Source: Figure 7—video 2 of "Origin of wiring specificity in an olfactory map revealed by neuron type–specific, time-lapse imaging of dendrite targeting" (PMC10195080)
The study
The authors label specific types of olfactory projection neurons (PNs) in Drosophila pupae and follow how their dendrites grow in the developing antennal lobe, in fixed brains and in live cultured brain explants.

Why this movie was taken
It is one of three movies of DL1 PN dendrites at different pupal ages, filmed fast enough to follow single terminal branches. The wild-type brain was dissected 6 h after puparium formation (APF) and imaged from 0 h ex vivo by adaptive optical lattice light-sheet microscopy, one volume every 30 s for about 15 min. The frames are a single greyscale panel labelled as dendrites of DL1 PNs (arrowhead in the first frame). This is presumably the 71B05-GAL4-driven, membrane-targeted Halo tag stained with JF646; a second channel recorded in the experiment (GFP in anterodorsal PNs) does not appear to be shown. Brightness reports label, not activity. The clock is HH:mm:ss; scale bar 10 µm. Anatomical directions are not marked on the frames.

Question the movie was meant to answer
How do individual dendritic branches behave over minutes at this age, and does their behaviour depend on the direction in which they point?

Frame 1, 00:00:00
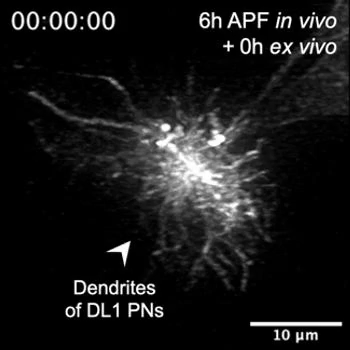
DL1 projection neurons are building the dendrites that will later receive input from one type of olfactory receptor neuron in a single glomerulus. In the fly, PN dendrites pattern the antennal lobe before adult receptor axons arrive (PMC3038883), so other cues probably guide this early targeting; one proposal is that semaphorins released by degenerating larval sensory axons repel PN dendrites carrying Sema-1a (PMC5426794). Each terminal branch can extend, pause, retract or disappear as its actin and microtubules assemble or collapse. Filming every 30 s tests whether a branch's fate depends on its direction, which could steer the arbour through selective survival.

At this moment the arbour is exploratory, sending fine branches to nearly all sides of a bright, oblique core, probably the main neurites with densely overlapping branch bases. The reach is uneven: two long, thin processes extend well beyond the bush on one side, and on another a stalk forks into several branches, so some have already extended 10 µm or more. Bright rounded swellings near the core hold much labelled membrane; they could be varicosities or folded membrane. Fainter strands leading away may be neurite or axon tracts. A single frame cannot show which branches are growing or retracting, nor which side faces the DL1 target.

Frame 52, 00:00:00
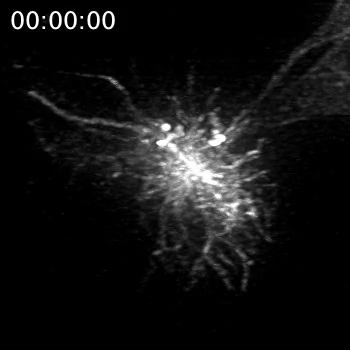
The DL1 dendrites have not changed, because the clock still reads 00:00:00 and every branch tip, fork and bright swelling sits where it was. This is the same volume with the labels removed, so it says nothing yet about branch growth or stability, but it does give a clean baseline for judging them.

The uncovered area clarifies one point of anatomy. One of the fainter strands noted earlier can now be followed as a smooth, gently curving process that runs from the edge of the arbour well beyond the reach of the terminal branches. A PN's single neurite enters the lobe from the cell body, gives off dendrites, and continues as an axon toward higher brain centres, so this strand is probably part of that neurite or axon path rather than an exploring dendrite. The view alone cannot tell which of the two it is.

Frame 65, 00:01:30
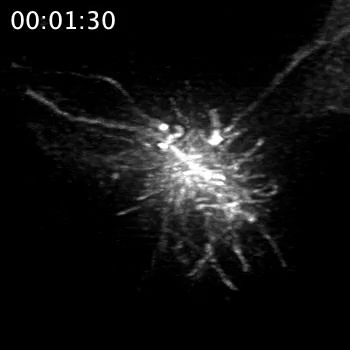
The DL1 dendrites are remodelling branch by branch within 90 s, while the arbour keeps its overall layout. Growth and loss occur side by side. A terminal branch below the core lengthens steadily toward its outer flank, and a thin branch emerges on the opposite flank within the last minute and keeps extending. Near the forked stalk, one branch holds its length for about a minute, then shortens in the final 30 s, whereas a neighbouring tip barely moves. So each tip probably controls its own actin assembly and withdrawal. Another tip has curled into a hook, perhaps probing or bending as it stalls; bending out of the plane could mimic some shortening.

The two long processes hardly change and the bright core persists, suggesting a more stable, perhaps microtubule-supported, framework beneath the exploratory tips. With both outcomes on the same side, this interval does not yet reveal a directional bias.

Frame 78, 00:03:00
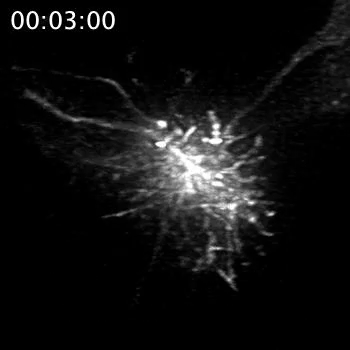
The DL1 dendrites keep the same framework while swapping terminal branches, and growth comes in bursts rather than at a steady pace. One thin branch advances mostly in the first 30 s and then nearly stalls. A fine branch pointing straight down from the bush makes the longest search so far, gaining about 2 µm between 1:30 and 2:30 and then pausing. On the far side of the forked stalk, a long outer branch shortens in every volume, while a branch nearer the stalk retracts after a brief hold. The stalk itself sprouts a stub by 2:30 that becomes a distinct side branch by 3:00, so growth starts along existing shafts as well as at tips, probably through local actin assembly.

The hooked tip has lost its loop, which suggests the bend was brief. A bright swelling near the core has resolved into a row of beads; membrane may be redistributing along that process, though rotation of the process could also explain it.

Both long processes stay put, supporting a stable scaffold. Sprouting and retraction are again close neighbours, so direction alone cannot yet explain branch fate.

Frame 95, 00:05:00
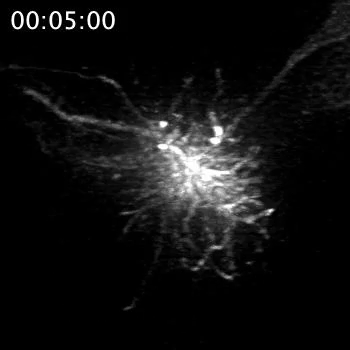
The DL1 dendrites still search by trial and error, with some branches extending while others withdraw. On the flank opposite the forked stalk, a new thin branch becomes visible by 4:30 and lengthens sharply by 5:00. A nearby branch forks, sends one arm farthest out at 4:00, and has lost that arm apart from a spot by 4:30. A lower side branch retracts in every volume, yet a thinner neighbour appears beside it by 3:30 and persists. The fine downward branch resumes a slower advance until 4:00, then stalls with a brighter, bent tip. Such fast reversals fit local actin turnover at each tip, though actin is not labelled.

The thin long process can be traced faintly to the field edge at 5:00. Its tip already lay about 1 µm from that edge, so any extension is small. The thicker partner shows no clear change in this interval. The beads near the core repeatedly merge and reshape, which weakens the idea of lasting membrane redistribution; rotation in depth could contribute. Growth and loss still occur in neighbouring branches, leaving directional bias unresolved.

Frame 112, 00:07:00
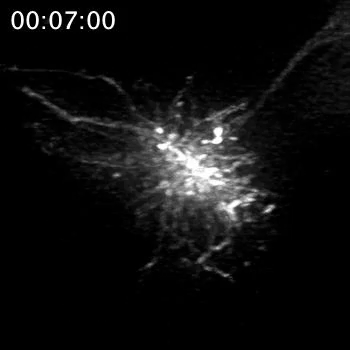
The DL1 dendrites are now withdrawing some of their longest searches while starting others. The fine downward branch that had stalled with a bent tip fades and creeps back until 6:00, then loses much of its length by 6:30, leaving only a faint trace of its old tip. Here the stall came before a collapse rather than stabilisation, probably as actin support in the tip failed. On the opposite flank, a thin branch beside the paired swellings shortens by 5:30 and is nearly gone by 6:00, just as an oblique neighbour emerges; that neighbour lengthens mostly up to 6:30 and then holds. These may be separate branches, but one swinging sideways is hard to exclude.

On the outer flank near the forked stalk, one branch's shaft disappears while its bright tip stays in place, suggesting that the shaft thinned or left the bright planes rather than a simple retraction from the tip. The nearby fork brightens and sharpens, perhaps by gathering membrane. Both long processes persist, and losses on opposing flanks still argue against a simple directional rule.

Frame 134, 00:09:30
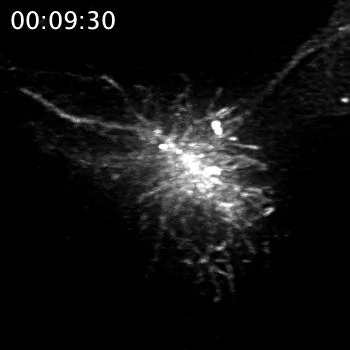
The DL1 dendrites keep turning over their tips, and some searches last only about a minute. From the oblique branch by the paired swellings, a thin extension reaches sideways by 7:30, persists at 8:00 and is gone by 8:30. A straight branch just below then becomes distinct and lengthens through 9:30, so withdrawal and growth remain close neighbours.

The bright fork breaks up by 8:00 as a slender branch grows outward from its base; this branch is longest around 8:30 to 9:00 and then fades. If membrane did gather there, it did not stay; it may have fed the new branch, though a shift in depth could also alter the fork. At the arbour's lowest edge, a simple branch sprouts two downward processes, which extend mostly between 8:00 and 9:00 and then stall, probably as actin assembly slows.

A round swelling at the base of the long processes, bright since the start, dims after 8:30, so even membrane-rich parts of the framework can change within a minute. It may be dispersing or leaving the bright planes. The thick long process holds, while its thin partner's outer shaft is only intermittently visible, as it was in the first minutes, which gives no sign of retraction. Direction still does not predict fate here.

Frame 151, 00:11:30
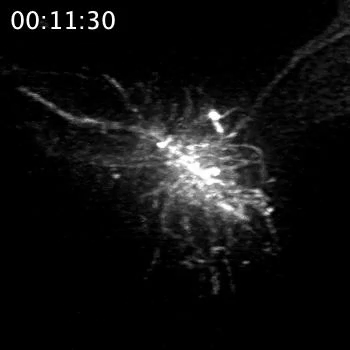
One DL1 branch now turns instead of withdrawing. The straight branch below the paired swellings bends at its tip by 10:00, and by 11:30 it forms a long arc along the arbour's edge. Its earlier shaft persists, so the tip probably steered by assembling actin on one side, perhaps in response to a local cue. A second process meeting the tip could look similar. A branch can therefore change heading during its life, which complicates scoring fate by direction.

Elsewhere, the bright spot that had lost its visible shaft becomes a starting point: a beaded process appears beneath it by 10:30 and lengthens to a few micrometres by 11:30. The spot is therefore probably still joined to the arbour. A fine downward branch extends far by 10:00, holds at 10:30, then draws back by 11:30. Beside the paired swellings, a double oblique strand is reduced to one. The swellings shift about 1 µm away from the core and become a bead and a rod, suggesting membrane moving along the neurite, though rotation could contribute. The swelling at the base of the long processes is no longer distinct by 10:30.

The thin long process becomes traceable again to the field edge by 10:30, so its earlier fading was not retraction.

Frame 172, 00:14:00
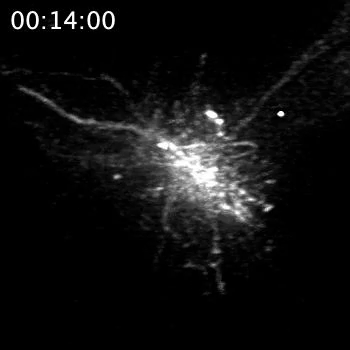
The DL1 branch that had turned did not commit to its new heading. Its arc along the arbour's edge shortens from the tip from about 12:00, and by 14:00 only the original shaft with a short hooked end remains. This weakens my suggestion of a steering response, since a cue that attracted the tip should have helped keep it there; the support in the bent segment probably failed within two minutes.

Other searches end faster. The beaded branch beneath the outer bright spot reaches its greatest length at 12:00 and is largely gone by 12:30, yet the spot it grew from stays, so the spot outlasts its branches. Meanwhile one downward branch extends by 12:30, holds for about a minute, then shortens slightly, while its parallel neighbour is lost or merges with it. On the opposite side, a thin branch appears by 13:00, lengthens by 13:30, then draws back slightly but survives to 14:00.

Both long processes persist. The paired swellings merge into a rod and then separate into beads, so their shape is not stable. Individual branches grow and withdraw on opposing sides, but the balance is becoming uneven: the outer reach of the forked-stalk side has fallen well below its starting extent, while the side with the long processes has kept its own. A slow shift in depth could add to this.

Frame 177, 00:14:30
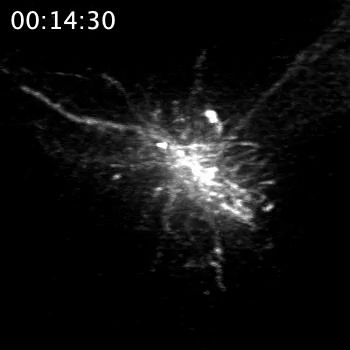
The DL1 arbour keeps its long-lived branches while the short ones change around them. The formerly turned branch loses the returning limb of its hook, leaving an almost straight shaft, so withdrawal of that detour is nearly complete. The main downward branch holds its length, and the short sideways process beside it remains. On the opposite side, the thin branch that appeared at 13:00 is still extended and its shaft can now be followed from the bush to its tip, so it has outlived many of the one-minute searches.

On the flank beside the core, several beads now appear as fine parallel strands and one spot as a short streak. Because many change together, sharper focus or a small shift is likelier than simultaneous sprouting. The swellings fuse again into a rounded mass with a curved tail, continuing their reversible reshaping; the mass now lies about 2 µm farther from the core than at the start.

Turnover has occurred in every direction, but survival looks less even: the two long processes have persisted since the start and both leave the same side, while the forked-stalk fan is sparse. That would fit selective stabilisation, but few branches and an unmarked target direction cannot establish it.

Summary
DL1 PN dendrites explore through short-lived terminal branches built on a longer-lived framework. Each tip probably grows or withdraws through local actin turnover, with microtubules perhaps supporting the core and long processes; neither was labelled. At 00:00 the arbour reached nearly all round, with two long processes on one side. By 01:30 neighbouring tips were growing and shortening independently, and by 03:00 the forked stalk had sprouted a side branch. A fine downward branch gained about 2 µm from 01:30 to 02:30, crept on until 04:00, stalled, then lost much of its length by 06:30. Near the swellings, an extension lasted only about a minute (07:30–08:00). Another branch bent into an arc by 11:30 and had withdrawn most of it by 14:30. The fan on the forked-stalk side thinned, leaving mainly one downward branch, while a thin branch on the opposite side lasted from 13:00 to the end. The oblique core and both long processes persisted, although the thin one was intermittently faint and one swelling at their base was lost by 10:30. The thicker long process advanced slightly, by just under 1 µm.

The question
The movie answers the first half clearly and the second only partly. Terminal branches grow, pause and retract within one to several minutes (00:00–01:30, 04:00–06:30, 11:30–14:30), with growth and loss on opposing sides, so no direction is free of turnover. Net survival differs: the labelled outer reach of the forked-stalk side falls to about half or less of its starting extent, while the side with both long processes changes little, so uniform bleaching cannot explain the difference. In the companion 3 h and 12 h movies, more of the outer labelled area persists over 5 min (about 80–85% against about 60% here), though brightness, noise and arbour shape differ. The pattern fits selective stabilisation, but few branches, overlap, possible depth shifts, unmarked anatomy and 15 minutes prevent a test. It needs 3D branch lifetimes scored against the DL1 target direction across several brains.

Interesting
1. *Slow, lasting growth.* The thick long process creeps outward by about 0.9 µm, mostly in the first 8–9 minutes, while a bright spot beside the arbour stays fixed, so field drift is unlikely. It may be a consolidated branch; microtubule entry is one proposed way to stabilise a filopodium (PMC4559444). Moderately sure of the advance, unsure of the cause, since straightening would look similar. Test: track it in 3D with a microtubule or EB1 marker, then disturb microtubules.

2. *A bright spot that outlasts its branches.* One spot on the outer flank near the forked stalk stays put from 02:30 to 14:30. Its visible shaft is lost by 06:00, and a beaded branch grows beneath it from 10:30 to 12:00 and is withdrawn by 12:30. It could be an anchored node where branches restart, or a branch seen end-on; shed membrane now seems less likely. The persistence is fairly certain, the meaning is not. Test: 3D tracking with a sparse cytoplasmic label and photobleaching of the spot; recovery would show continuity.

3. *Mobile swellings.* The paired swellings shift between beads, rods and a rounded mass and move about 2 µm away from the core, mostly after 08:00, while another swelling nearby disappears. They may be mobile membrane stores feeding branches. Movement and reshaping are fairly certain, but rotation could contribute and the function is a guess. Test: co-image endosomal and actin markers, asking whether swelling loss precedes nearby growth.

